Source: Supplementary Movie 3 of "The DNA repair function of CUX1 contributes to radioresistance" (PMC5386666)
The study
The authors change the levels of CUX1 and of the DNA glycosylase OGG1 in human cells, irradiate them and measure survival and repair. They also damage DNA locally with a laser in living cells and film fluorescently tagged proteins.

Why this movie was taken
To test a CUX1 fragment containing only CUT domains 1 and 2, with an added nuclear localization signal and GFP (C1C2-NLS-GFP, green). Transfected U2OS cells were pretreated with Hoechst 33342 and damaged by a single line scan of a 405 nm laser at 70% power. Spinning-disk confocal, 40x objective, one image every 5 s for about 5 min; clock printed at top left (0 to 4 min 55 s). Single panel; no scale bar, and the laser line is not marked.

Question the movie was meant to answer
Does the distribution of the GFP-tagged protein change after laser micro-irradiation, and if so where, how soon and for how long?

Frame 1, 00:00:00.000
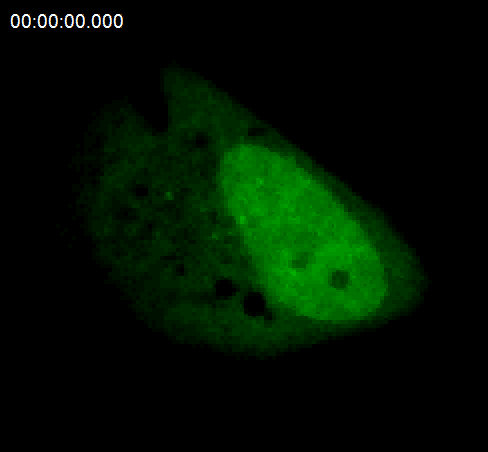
This U2OS cell carries a CUX1 fragment, C1C2-NLS-GFP, that the import machinery has concentrated in the nucleus: GFP is several-fold brighter there than in the thin cytoplasm. The cytoplasmic remainder probably reflects overexpression, newly made protein and some leakage of a small fusion back through the pores. Rounded cytoplasmic gaps are probably vacuoles or lipid droplets that exclude it.

Full-length CUX1 is a DNA-binding protein with three CUT domains and a homeodomain. In other work its CUT domains stimulate OGG1, the glycosylase that removes 8-oxoguanine at the start of base excision repair. This fragment keeps only CUT domains 1 and 2, so the experiment asks whether they suffice to bring the protein to damage. Hoechst bound to DNA absorbs 405 nm light and sensitises it, so a line scan should leave a narrow track of oxidised bases and strand breaks. Recruitment would appear as GFP gathering along that track while the surrounding nucleoplasm dims.

For now the fragment fills the nucleoplasm with only mild unevenness, probably following chromatin density, and is depleted from two rounded regions, most likely nucleoli. No line of enrichment or bleaching crosses the nucleus, so this serves as the baseline, although the frame cannot show whether the laser has already fired.

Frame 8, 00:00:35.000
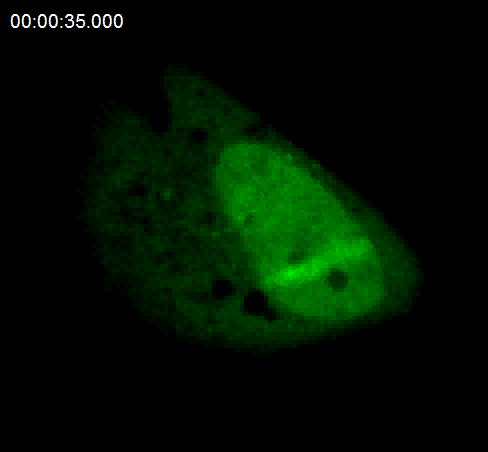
The C1C2 fragment is gathering on a narrow track of chromatin, almost certainly the laser-damaged line. GFP drops abruptly across the whole cell, cytoplasm included, between 5 and 10 s, which probably marks the laser pulse, and a faint thin track is already there at 10 s. It is distinct by 15 to 20 s, when it has reached about half its later enrichment, and keeps strengthening to 35 s. It spans the nucleus, passes between the two nucleoli and ends at the nuclear edges, with no counterpart in the cytoplasm, as expected if the fragment is binding damaged DNA or proteins assembled there.

New synthesis is far too slow to explain this. More likely, freely diffusing fragment is captured and held: the cytoplasm regains its brightness after the drop, while nucleoplasm away from the track ends about 9% dimmer than at the start, which photobleaching alone would not predict. A small fusion can cross a nucleus within seconds, so the gradual rise probably reflects binding or newly exposed sites.

CUT domains 1 and 2 therefore appear sufficient for recruitment, as a review also reports (PMC9511810), either directly or through partners such as endogenous OGG1. The brightest spot, beside the smaller nucleolus, may mark denser, Hoechst-rich chromatin that took more damage.

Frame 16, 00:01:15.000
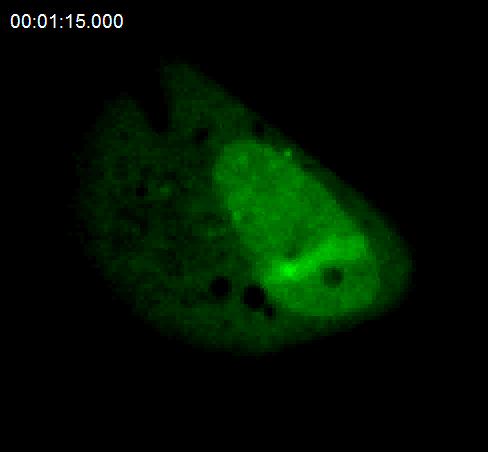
The C1C2 fragment finishes its fast loading phase and settles on the damaged chromatin. Enrichment over the nucleoplasm grows by roughly another quarter after 35 s, flattens at about 50 to 55 s and holds to 75 s, suggesting that binding and release are approaching balance, or that free sites or free fragment are becoming limiting. Steady brightness need not mean the same molecules stay put; bleaching and recovery of the track would be needed to measure exchange.

The stretch between the nucleoli gains about as much, in proportion, as the focus beside the smaller nucleolus, and the far end gains least. The focus stays the brightest and rounds up, so local chromatin there probably offers more sites. The track also widens, by roughly a fifth to a quarter since 35 s. In other work, PARP-driven chromatin relaxation expands laser-marked chromatin within seconds to minutes (PMC12913851), which could explain this, though outward spread of binding or a small focus change could too.

As the nucleus shifts slightly, the track moves with the nucleoli, supporting attachment to a nuclear structure such as chromatin. Both nucleoli remain depleted of the fragment.

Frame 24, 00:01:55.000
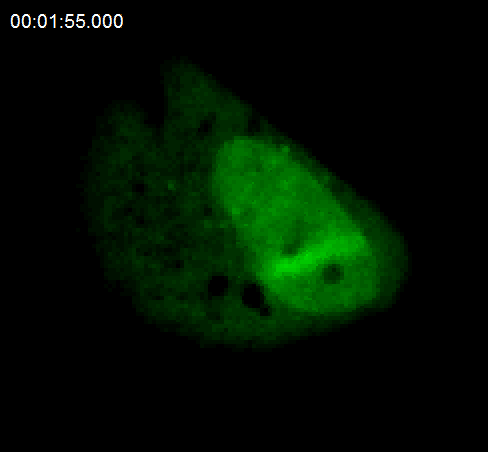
The C1C2 fragment is still held on the damaged chromatin almost two minutes into the recording, but it is no longer accumulating. The track still spans the nucleus between the two nucleoli, with almost the same enrichment as at 1 min 15 s, so binding and release remain near balance, or release is only starting to win. Repair has not yet removed most of the sites, or the fragment rebinds to what remains. The track has gone on widening a little and is now about a third wider than at 35 s, which fits continued loosening of damaged chromatin or outward spread of binding.

The focus beside the smaller nucleolus gradually loses its sharp peak and merges into a more even band. Local sites there may be turning over, or the loosening chromatin may be spreading its bound protein. A slight focal shift is a real alternative, because the smaller nucleolus now appears elongated and a punctum at the nuclear edge fades too.

The cytoplasmic rim beyond the rounded nuclear end, next to one end of the track, has thinned by roughly a tenth to a sixth since the first minute, probably mild edge retraction. The thin margin farthest from the nucleus only fluctuates about its usual position.

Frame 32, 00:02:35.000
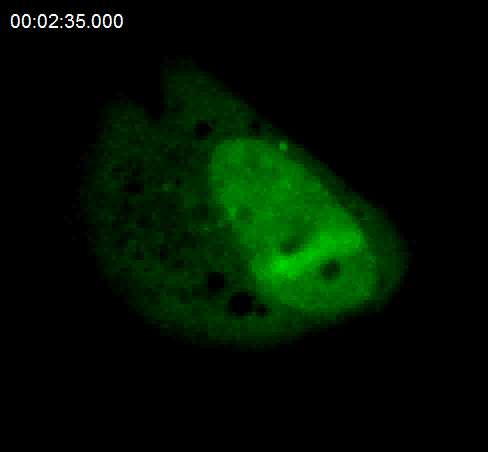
The damaged chromatin still holds most of its C1C2 fragment at 2 min 35 s, but a slow net loss has begun. The track spans the nucleus between the two nucleoli and remains clearly brighter than the surrounding nucleoplasm, with its enrichment down by about a tenth since 1 min 55 s. Release therefore probably starts to outpace binding, as it would if repair were slowly removing sites, though bulk photobleaching should not lower a ratio between track and nucleoplasm. The fragment does not show the rapid rise and fall expected if its sites vanished within a minute or two. Its edges are soft, but any further broadening is too small to support continuing chromatin spreading.

The focus beside the smaller nucleolus is distinct again, and the punctum at the nuclear edge has also returned. Its earlier fading was therefore partly a focus change, and a locally richer or more heavily damaged patch of chromatin is again plausible, although the focus shares the general decline.

In the cytoplasm, the vacuole-like body nearest the nucleus looks rounder and sits slightly farther from the nuclear edge, probably ordinary organelle movement, with some contribution from focus.

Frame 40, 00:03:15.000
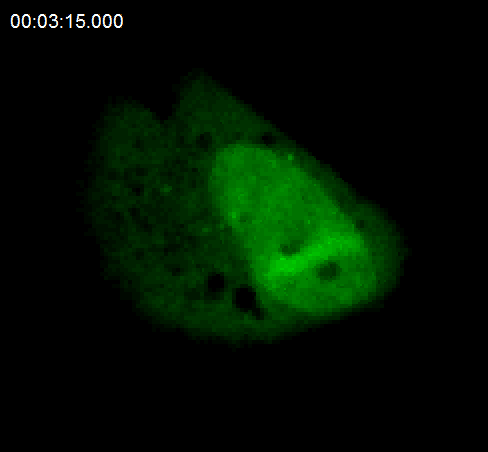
The damaged chromatin still retains most of its C1C2 fragment at 3 min 15 s, more than two minutes after the fast loading phase, but it is slowly giving it up. Enrichment over the nucleoplasm has fallen by about a fifth from its peak, along the whole track and not only at the focus beside the smaller nucleolus. Gradual repair or slow release would do this. The track keeps its place between the nucleoli and gains no width.

The cell body changes more visibly. The pointed lobe starts to draw back at about 2 min 40 s, the edge beyond the vacuoles moves inward, and the margin near one end of the track becomes indented, faintly from about 2 min 25 s and most deeply near 3 min 5 s. The nucleus begins to shorten along its long axis, mainly at the end facing the retracting lobe. Retraction and nuclear shortening together suggest a pull from actomyosin tension or weakened adhesion under light stress, transmitted to the nucleus. A shortening nucleus may also thicken and add nucleoplasm to the optical section, which would exaggerate the track's fading.

The largest vacuole-like body, after its brief move away, returns to its former spacing from the nucleus.

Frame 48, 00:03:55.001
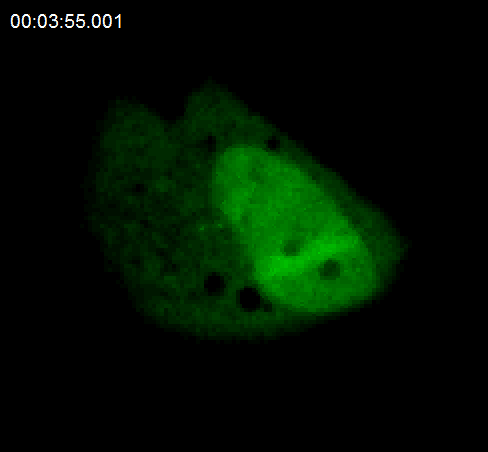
The damaged chromatin still holds the C1C2 fragment at 3 min 55 s, more than three minutes after fast loading ended, but its net loss continues. The track runs between the two nucleoli without further spreading, and its enrichment over the nucleoplasm has fallen by about a third from its peak. Single frames vary, and the focus beside the smaller nucleolus was brighter at 3 min 50 s, but the decline runs through the whole interval along most of the track, so focus alone is unlikely. Gradual repair or release outpacing rebinding would explain it; uniform photobleaching would not change the ratio.

The cell body continues to contract on the lobe's side. The pointed lobe draws back, and the nucleus shortens further at the end facing it while keeping its width. The nucleoplasm away from the track brightens slightly, so the nucleus may be thickening as it shortens, which would dilute the track's contrast. The rounded margin beyond one end of the track narrows into a corner as its neighbouring indentation straightens. This suggests tension pulling the edge taut between points that still adhere, although adhesions are not labelled. The largest vacuole-like body keeps its place close to the nucleus.

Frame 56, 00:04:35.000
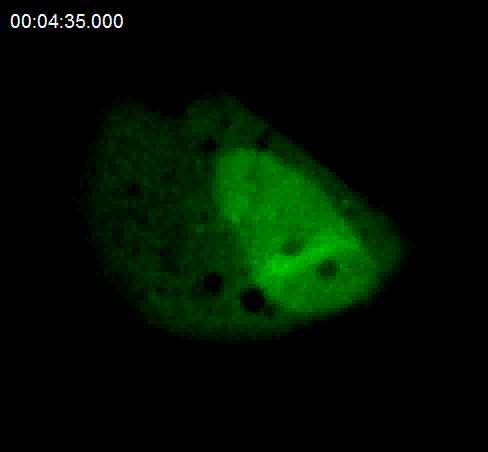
The damaged chromatin still holds the C1C2 fragment at 4 min 35 s, and its slow loss is levelling off. The track stays distinct from the surrounding nucleoplasm, and the focus beside the smaller nucleolus is still its brightest part, but enrichment is now between 60 and 65% of the peak and changes little after about 4 min. Enough sites survive, or are re-formed, to keep the fragment there for over four minutes. The track has not widened in this interval, so any chromatin loosening was early and limited.

The pointed lobe shortens and blunts until about 4 min 5 s, then its tip holds its place. The nucleus stops shortening at the same time, having lost about 8% of its length at the end facing the lobe since 2 min 35 s. That shared timing supports a mechanical link between the retracting lobe and the nucleus. It also warns that part of the track's fading may have come from the changing nuclear shape, since both slowed together. The opposite margin and the corner beyond the track hold their places, so this is local retraction between anchored edges. The largest vacuole-like body stays close to the nucleus, at much the same spacing as in the first two minutes.

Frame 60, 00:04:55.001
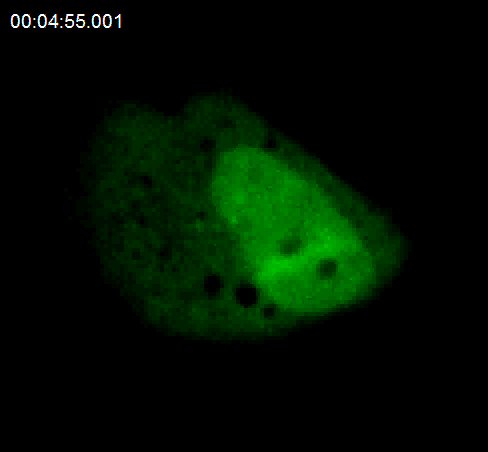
The damaged chromatin still holds the C1C2 fragment when the recording ends at 4 min 55 s, so release and repair have not emptied its sites. Enrichment stays near the level of 4 min 35 s, between 60 and 65% of the peak. The track is sharp at 4 min 50 s, and only in the last frame does its middle look softer between the nucleoli. A small vacuole-like body at the nuclear edge becomes distinct in that same frame, so a focus change is likelier than sudden unbinding.

For this fragment, then, recruitment is visible by 10 s, probably within 5 s of the pulse, plateaus at about 50 to 55 s, holds to about 2 min and then declines by rather more than a third. CUT domains 1 and 2 appear sufficient, but the movie cannot show whether they bind lesions directly or through partners, or whether the sites are oxidised bases or strand breaks.

The largest vacuole-like body shifts by about a third of its diameter in the last step without clearly widening its gap to the nucleus, so it is not fixed there. The retracted lobe keeps its length and looks slightly rounder, and the nucleus shortens no further.

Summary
The U2OS nucleus holds a large pool of C1C2-NLS-GFP, a CUX1 fragment with CUT domains 1 and 2 that is probably mobile and can be captured by damaged chromatin. At 0 s it fills the nucleoplasm, is depleted from two probable nucleoli and shows no track. A sudden whole-cell dip between 5 and 10 s probably marks the laser pulse. The fragment then gathers on a line between the nucleoli: faint at 10 s, half-loaded at about 20 s and at its plateau by 50 to 55 s. Nucleoplasm away from the track dims by about 9% while the cytoplasm recovers, which fits redistribution of existing protein.

The track moves with the nucleus, widens until about 2 min and persists to 4 min 55 s. From about 2 min its enrichment over the nucleoplasm declines steadily, levelling off after about 4 min at 60 to 65% of the peak. Slow release or repair fits, but the nucleus also loses about 8% of its length between 2 min 35 s and 4 min 5 s, and thickening could dilute the track. The cell edge retracts over the same period, most clearly at the pointed lobe.

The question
Yes, the distribution changes. The GFP-tagged protein gathers along one nuclear line, almost certainly the laser track, by 10 s on the clock and probably within 5 s of the pulse, and stays enriched for the rest of the film. The frames at 0, 10, 20, 35 and 55 s show onset and rise; those at 2 min 35 s, 3 min 55 s and 4 min 50 s show persistence with partial decline.

The movie answers where and how soon clearly, but how long only partly: the track outlasts the recording, and the decline may be partly optical. In the companion film that is probably full-length CUX1, one nucleus kept its peak enrichment to the end and the other lost about a fifth, so this cell's larger loss need not be a property of the fragment. The other films fit the remaining legends, so this is probably Movie 3. CUT domains 1 and 2 then suffice for recruitment, as a review also states (PMC9511810). One cell without a GFP-only control cannot show whether binding is direct or to which lesion.

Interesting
1. Fragment accumulates unevenly, with a recurrent focus beside the smaller nucleolus (strong at 1 min 15 s). Perinucleolar chromatin there may be denser or take up more Hoechst, and so suffer more damage. Confidence is low to moderate, because the focus fluctuates with focal plane. Z-stacks with a DNA marker and staining for 8-oxoguanine and γH2AX would test this.

2. The track widens by about a third between 35 s and 2 min, then stops. The probable full-length CUX1 track widens early too. This could be PARP-driven chromatin relaxation, which expands laser-marked chromatin within seconds to minutes in other work (PMC12913851). The widening is fairly certain, its cause is not, since binding could spread without chromatin moving. Photoactivatable histone H2B in the irradiated line, with and without PARP inhibitor, would separate the two.

3. The pointed lobe retracts from about 2 min 40 s to 4 min 5 s, and the nucleus shortens at the end facing it over nearly the same interval. Light stress may weaken adhesions or raise actomyosin tension, with the pull passed on to the nucleus. The changes are fairly certain, their cause is not. Unirradiated cells under identical imaging, laser targeting outside the nucleus, and myosin inhibition would test it; z-stacks would show whether nuclear thickening lowers the track's contrast.

